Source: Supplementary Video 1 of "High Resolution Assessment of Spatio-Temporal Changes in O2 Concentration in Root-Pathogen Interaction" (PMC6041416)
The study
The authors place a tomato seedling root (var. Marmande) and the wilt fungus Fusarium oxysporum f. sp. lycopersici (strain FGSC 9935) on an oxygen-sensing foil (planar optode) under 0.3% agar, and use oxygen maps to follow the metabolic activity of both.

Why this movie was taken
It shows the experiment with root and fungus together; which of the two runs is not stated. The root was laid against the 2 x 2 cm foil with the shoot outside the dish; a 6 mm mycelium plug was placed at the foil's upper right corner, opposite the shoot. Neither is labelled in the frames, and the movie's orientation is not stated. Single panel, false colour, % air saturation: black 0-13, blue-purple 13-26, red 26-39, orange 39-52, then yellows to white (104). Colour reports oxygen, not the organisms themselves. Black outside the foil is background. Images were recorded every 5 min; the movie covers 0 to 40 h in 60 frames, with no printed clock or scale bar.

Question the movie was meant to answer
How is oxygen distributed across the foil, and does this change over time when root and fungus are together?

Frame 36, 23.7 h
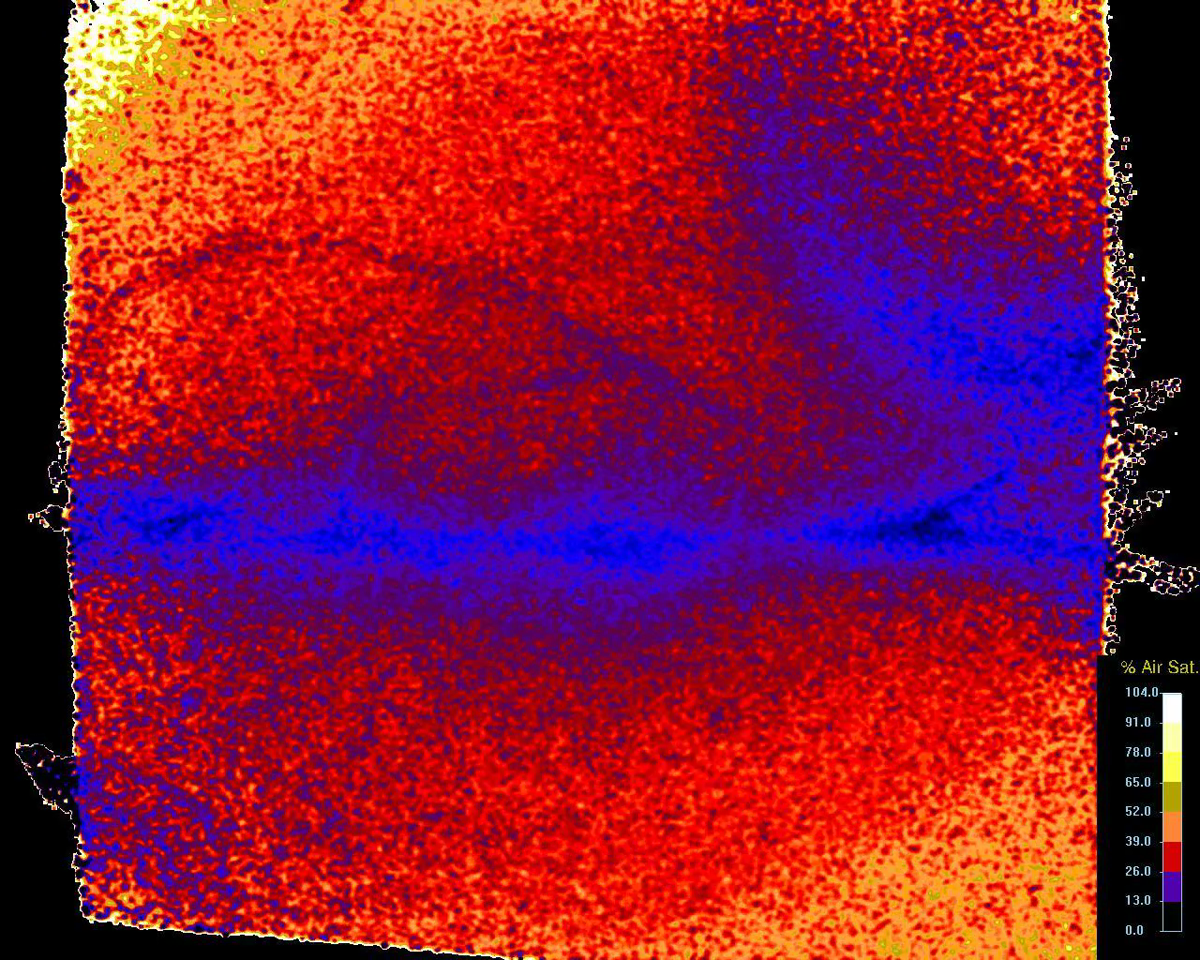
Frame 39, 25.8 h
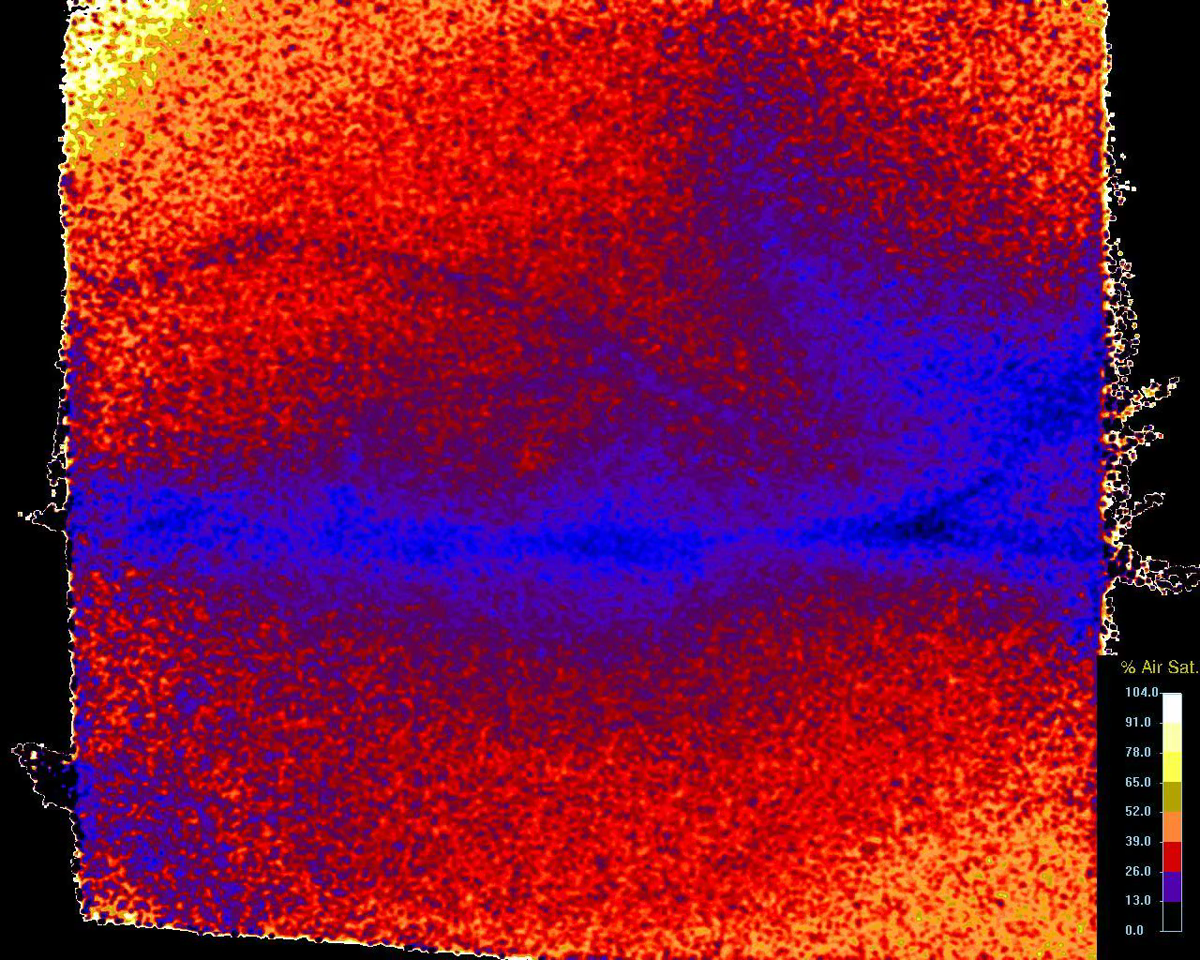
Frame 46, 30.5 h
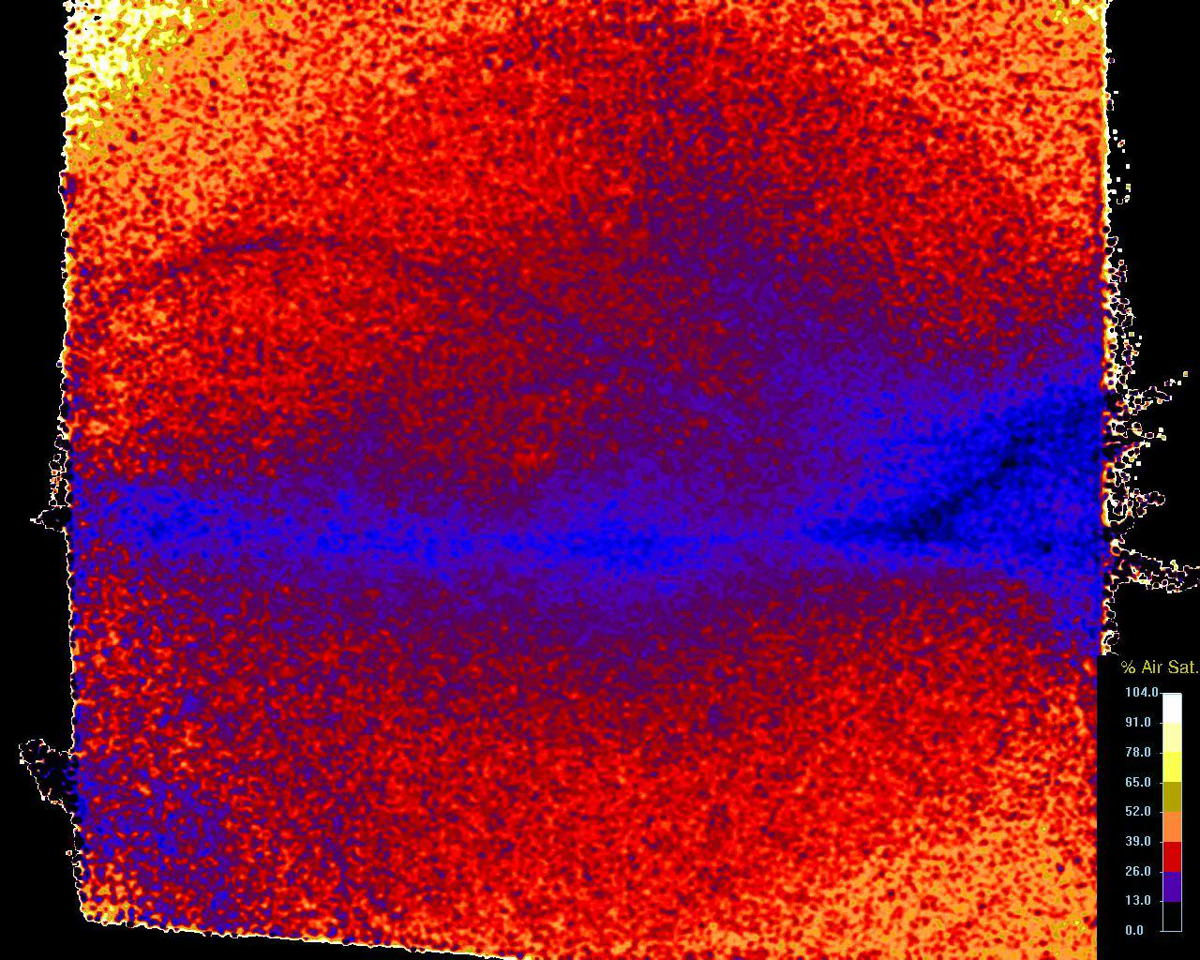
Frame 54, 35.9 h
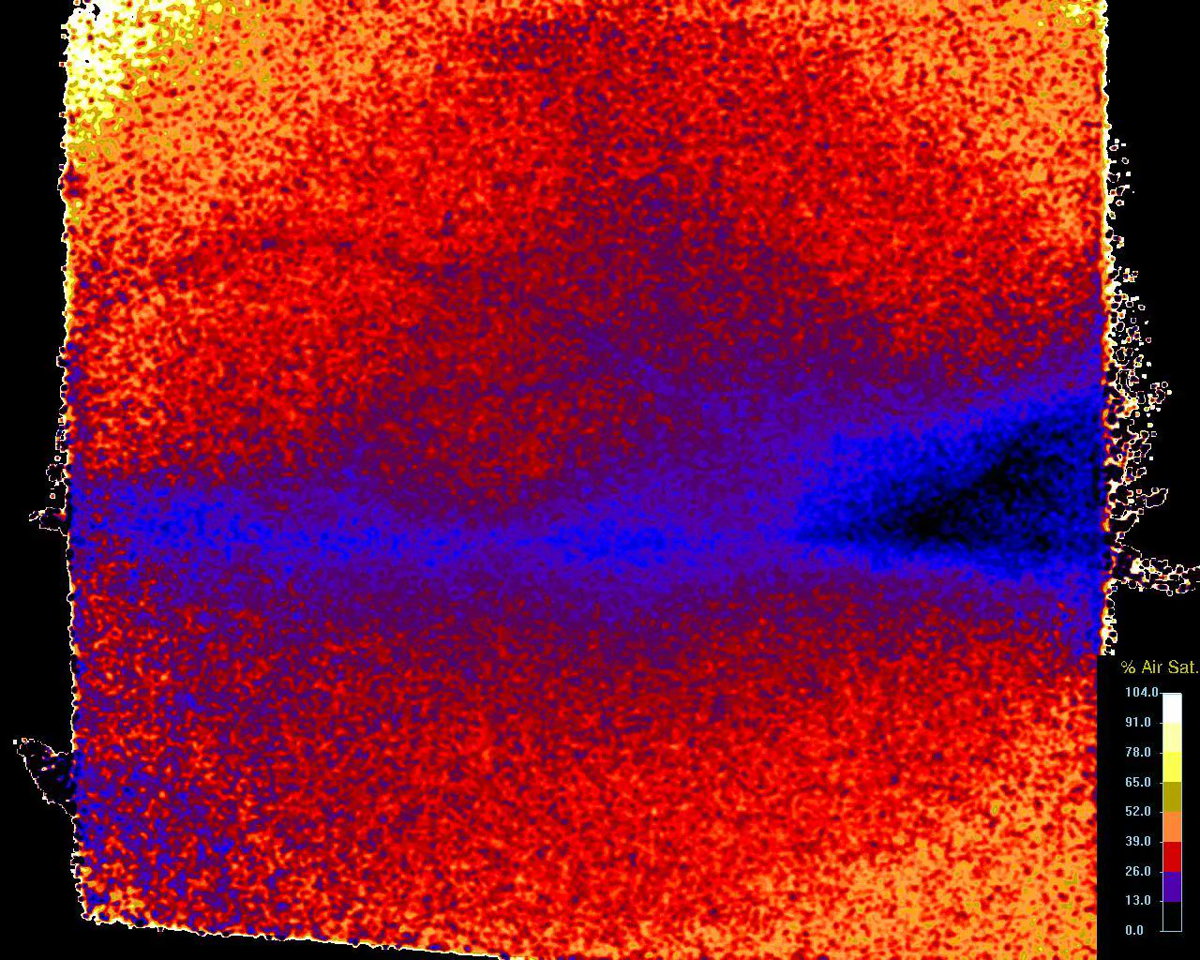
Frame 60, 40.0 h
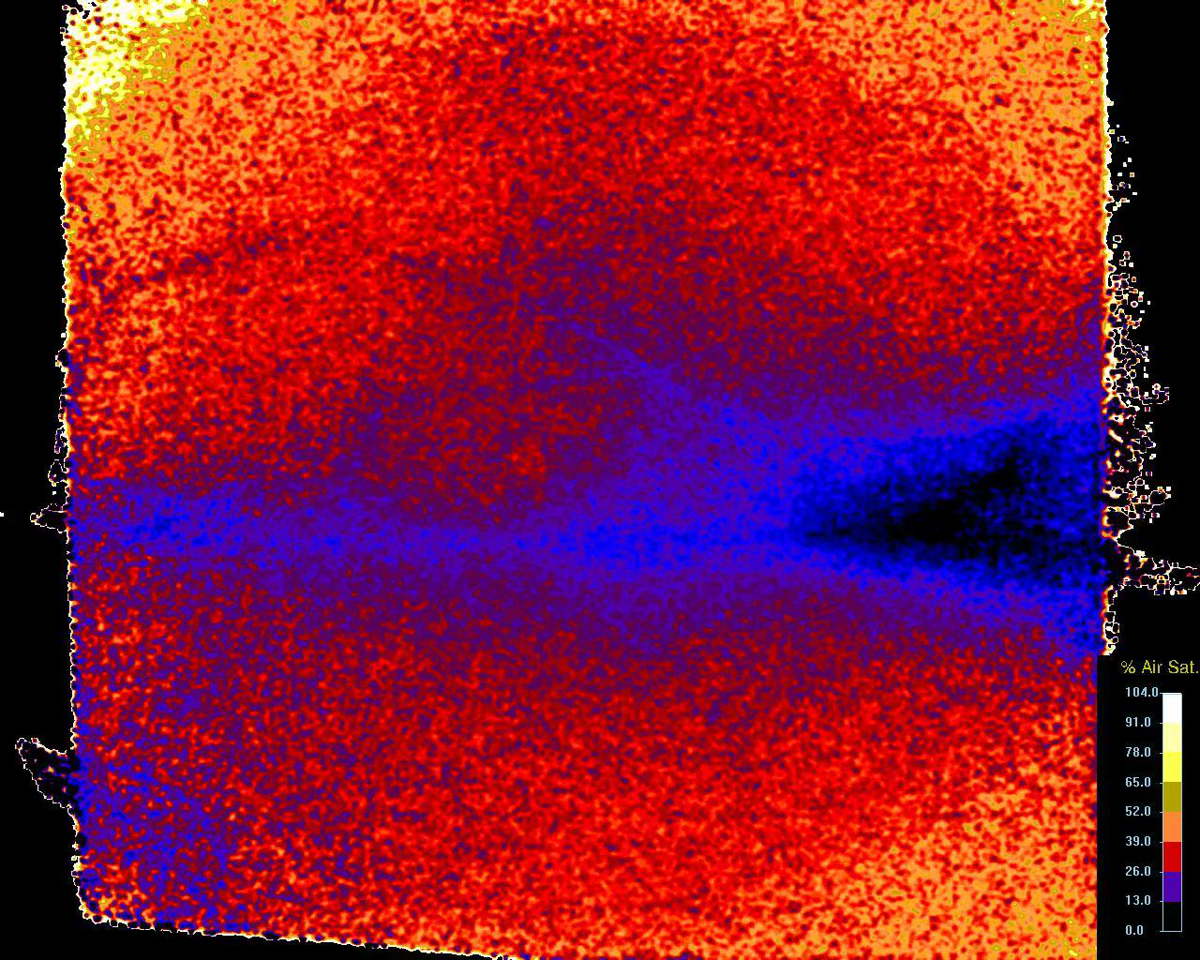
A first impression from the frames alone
Oxygen demand rebounds hours after the two sinks meet. Seen: the fungal crescent weakens from about 18 h and is shallow by 23.7-25.8 h. A thin line joins it to the spur by about 27 h, but widespread oxygen below 13% appears only at about 32-36 h and is densest at 37-40 h. Distant agar is nearly steady then, so a whole-foil shift does not explain it. Inference: the delay of several hours suggests a second process after the sinks merge, such as hyphal proliferation on root carbon, tissue entry, induced root respiration or an oxidative burst. Oxygen maps cannot separate these, and slow accumulation of biomass would suffice.

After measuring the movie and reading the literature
Fungal oxygen demand revives modestly at the root
In one movie, the fungus's moving oxygen-consuming front weakens over bare agar and becomes somewhat stronger again at the tomato root; much of the delay is travel time, but a late, nearly simultaneous darkening coincides with a change across the whole sensor, so its cause cannot be told.

What could not be tested comes first. There is one movie and no second run, dead root, temperature record or microscopy, so cause and repeatability are open. Two tests also went against clean stories: the wedge as a whole has no distinct second onset, and the late step seen there also appears in placebo boxes.

The wedge between side branch and main root does lose oxygen late. It falls from about 30% at 10-16 h to 16% at 26 h, 9% at 32.5 h and 6-7% at 37-40 h; the remote root does not follow. The line said to join the two sinks is visible from the first hours, probably a fine root.

Does demand really rebound? Subtracting what each place had already lost before the front arrived, the front's added deficit weakens over bare agar and rises again at the root in 4 of 4 neighbouring strips: by about 3-5 points with a fixed baseline and 5-8 if the local root faded like the remote root. With the other colour scale and fixed baseline the rise is only about 1.6-2 points, still in 4 of 4. So a modest rebound is seen. My earlier view, that two constant sinks merely overlap, did not survive this test.

Is there a delay needing a second process? Partly no. Change maps show one arc of oxygen loss with recovery behind it, and in the outermost strip it crosses the wedge within about 2 h of its extrapolated timetable. There the lag is travel time. But that is 1 strip of 4. In the next strip two rows are 4-6 h late; the two inner strips lack a usable early arrival; and in 3 of 4, the rows near the main root darken fastest almost together at 34.6-37.3 h.

That late event is ambiguous. Agar rises by about 3 points at 34.6-35.3 h, and all four placebo boxes show steps at 34.8-36.2 h. A temperature change, arrival at the main root, or an induced response could each contribute. The agar gained oxygen while the wedge lost it, so the shift alone does not make the wedge dark.

I favour a moving fungal sink that arrives, strengthens moderately and persists at the root. Feeding on root carbon is plausible but untested, as are entry, root respiration and an oxidative burst.

The paper reports root colonization and overlapping respiration but plots coarse regions to 30 h, with no wedge or rebound; its clock disagrees with the movie's. Expanding mycelial oxygen sinks are known. The remainder is modest and rests on one movie.

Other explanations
(a) A distinct post-contact process (hyphal proliferation, entry, induced root respiration or oxidative burst) beginning at about 35 h, about 20%. For: rebound in 4 of 4 strips, bunched loss in 3 of 4; main-root hinge near 33 h; right-minus-left step at 36.0 h preferred to a ramp, BIC -66 vs -55. Against: no distinct second onset in the wedge as a whole. The step is not specific: across the five boxes tested AR(1)-noise p is 0.022 (wedge box), 0.025 (mid-root, same sign), 0.020, 0.003 and 0.055 (three agar boxes, opposite sign), at 34.8-36.2 h. The same hours bring front arrival at the main root.

(b) A foil-wide environmental step amplifying or mimicking the late jump, about 45% as a contributor, about 10% as the main cause of the late part. For: agar shift at 34.6-35.3 h, similar shifts at 7.5-8.8 and 16.3-16.9 h, steps in all four placebo boxes, temperature-linked O2 in the controls. Against: the sign is opposite (agar gains O2 while the wedge loses it), and deepening began hours earlier. No temperature record for this run.

(c) Simple overlap of two unchanged sinks, about 5%. Against: 4 of 4 strips rebound after baseline subtraction; though only 1.6-2 points with the other anchoring and fixed baseline.

(d) Root or branch growth, under 5%: lines are present from the start.

(e) Display, noise or drift artefact, under 5% for the main deepening: both anchorings agree and remote root does not follow.

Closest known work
Nearest: PMC6041416 (opened; the source). Same experiment; reports the sink moving to and colonizing the root. Left as new: the weakening over agar followed by a modest local rise at the root, and its timing, in one movie.

PMC9239063 (opened by passages): oxygen mapping of Coprinopsis cinerea mycelium shows steadily expanding O2-depleted zones with steep borders. Same kind of growing fungal sink; different fungus, no root, no rebound in the passages read.

PMC8828976 (opened by passages): F. oxysporum colonizing the root surface and competing for nutrients there. Supports the root as a habitat; no O2 maps in the passages read.

PMC7567819 (search abstract only): roots direct F. oxysporum hyphal growth; no O2 map mentioned.

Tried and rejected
Joining line as a new fungal bridge: rejected, present early. Whole-foil drift as the whole cause: rejected. Distinct second onset in wedge minus agar: not found; the two-hinge fit adds only a flattening at 37.6 h, and a step model is worse than the single hinge. My own first reading, that the whole delay is travel and the added deficit is constant: withdrawn after a check (clean in 1 of 4 strips; rebound in 4 of 4). The 36 h step as proof of a local event: withdrawn, because placebo boxes step too. Part of the step in agar-referenced traces comes from the reference, as remote roots also shift by about 3 points. A clock match to Figure 4 failed. With the other colour anchoring, arrival fits are weaker before contact (pre-contact r2 0.74 in the outermost strip, 0.98 in the next, near 0 in the inner two). Literature searches found no other root-pathogen optode time course.

